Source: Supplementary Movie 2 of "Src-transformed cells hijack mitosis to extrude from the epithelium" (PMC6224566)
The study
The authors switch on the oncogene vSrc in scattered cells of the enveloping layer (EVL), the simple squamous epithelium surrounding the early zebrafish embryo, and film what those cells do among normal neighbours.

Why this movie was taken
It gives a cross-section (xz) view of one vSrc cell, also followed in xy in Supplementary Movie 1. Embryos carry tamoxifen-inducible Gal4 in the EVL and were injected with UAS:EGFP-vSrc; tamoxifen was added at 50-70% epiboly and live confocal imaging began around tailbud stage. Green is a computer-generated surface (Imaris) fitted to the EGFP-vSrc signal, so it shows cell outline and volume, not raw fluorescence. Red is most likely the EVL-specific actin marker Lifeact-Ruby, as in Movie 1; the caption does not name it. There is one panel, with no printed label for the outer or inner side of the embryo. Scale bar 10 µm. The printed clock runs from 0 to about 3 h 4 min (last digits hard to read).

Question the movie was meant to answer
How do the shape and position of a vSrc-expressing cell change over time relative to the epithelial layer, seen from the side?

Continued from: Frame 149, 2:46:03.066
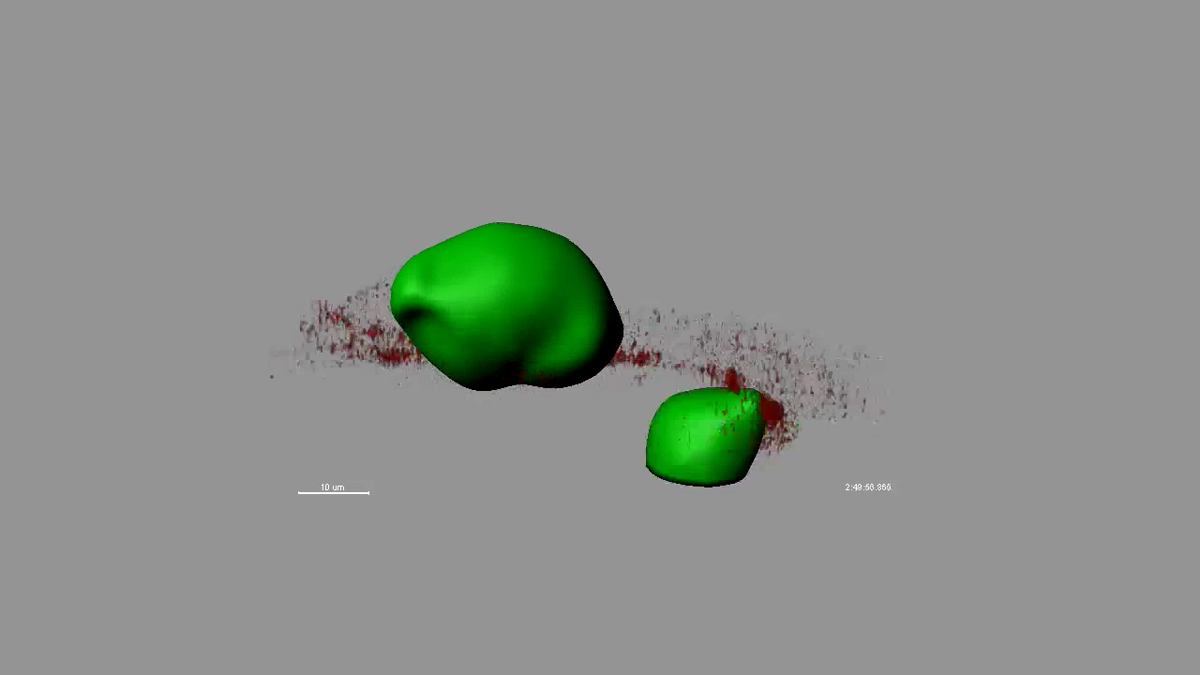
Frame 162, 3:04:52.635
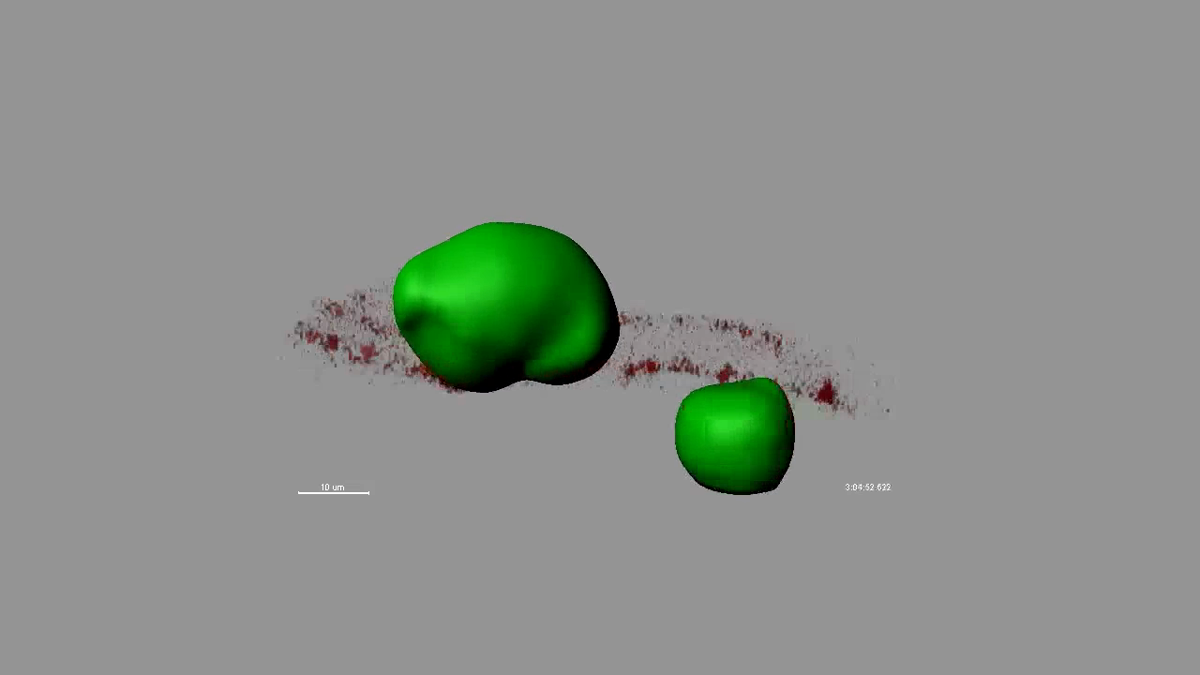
The basal vSrc body is rounding up beneath the epithelium while its dense actin cap turns away from this view. At first its upper shoulder stays drawn to a point at the actin. From mid-interval that actin spreads over the shoulder, then thins and is out of sight by the end, while the point rounds off, the body grows from about 14 to 16 µm tall and shifts some 4 µm away from its partner. The surface view of the same body (Supplementary Movie 1) still shows the cap at the end, swung to the side hidden behind the body here, so its disappearance is not evidence of a released contact. The body's top still touches the layer.

The layer's actin again resolves into two lines, probably the neighbours' apical and basal cortices or a tilted sheet seen edge-on. The lower one now runs above the basal body, consistent with neighbours covering it, but not proof of sealing.

The outer body barely changes, about 32 by 24 µm, and still spans the layer. Most of its interior stays poor in actin in the surface view, so it is probably an inert remnant, while the basal body remains active. Without labelled nuclei, unequal division and fragmentation cannot be told apart here. The movie ends without outward release.

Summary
The EVL is a thin epithelial sheet whose cells are normally held flat by junctions and cortical actin. At the start, the vSrc cell is already a broad dome, about 36 by 21 µm, seated in the sheet, and it stays anchored for about 25 minutes. By 0:41 it narrows and thickens, mainly by pushing a lobe below the layer, as expected if cortical tension rose through vSrc activity, mitotic entry or both. From about 0:54 a crease near the actin band divides dome from lobe. This neck tightens by 1:28, reopens by 1:50, then closes within minutes at around 2:10-2:12. A round outer body and a smaller basal body result. A contractile ring lying roughly parallel to the sheet probably cut the cell; this section resolves none, but the surface view of the same cell (Supplementary Movie 1) shows actin concentrated at the neck beforehand. At 2:31 the outer body abruptly loses its smooth form. The basal body repeatedly reshapes, carrying a dense actin cap, and rounds up beneath the sheet by 3:04. The outer body still spans the layer.

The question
The movie answers this partly. It clearly shows that the vSrc cell rounds, extends basally and separates into outer and basal bodies (compare 0:00, 0:41, 1:58 and about 2:27), which the authors' caption calls an apico-basal split. The basal part ends almost wholly beneath the sheet at 3:04, its top still touching it. The outer part rises only a few micrometres relative to the actin band and is not seen to leave, so outward extrusion is not demonstrated. The cause of separation also remains open: a cytokinesis-like cut, unequal division and squeezing by neighbours all fit. There are no labelled nuclei, myosin or membranes, no orientation label and no normal-cell control; a fitted surface can miss thin bridges and dim regions, and the actin shown matches only a thin section of the field. Nor are all neighbours plainly normal: the surface view shows a second bright vSrc cell and a weakly labelled one beside this cell.

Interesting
First, the cut is very unequal: the outer body has roughly four to six times the basal volume. In two other vSrc cells of this study (Supplementary Movies 4 and 5), the large body keeps one intact nucleus while small pieces without an evident nucleus come off, and in Movie 4 Anillin lines the cortex around that nucleus beforehand. A cytokinesis-like cut without nuclear division is therefore my preferred reading, with moderate confidence. The nucleus need not always stay outside: KRas-transformed cells in zebrafish epidermis pinch off their apical membrane and keep the nucleus below the ring [PMC8664939]. Labelled histone and Anillin in this view would test it.

Second, the neck narrows and reopens before its fast final closure. Tension might fluctuate until a stable ring assembles. I am moderately confident the reopening is real, though surface fitting could contribute. Raw membrane imaging with a myosin reporter, plus laser cuts at the neck, would test this.

Third, the outer body dents within about a minute at 2:31, just when the surface view shows it losing its smooth outline and about half or more of its internal actin signal. It has probably ruptured or died, while the basal body stays active. I am fairly confident of the change, less of its meaning. A membrane-impermeant dye and a caspase reporter would test it.

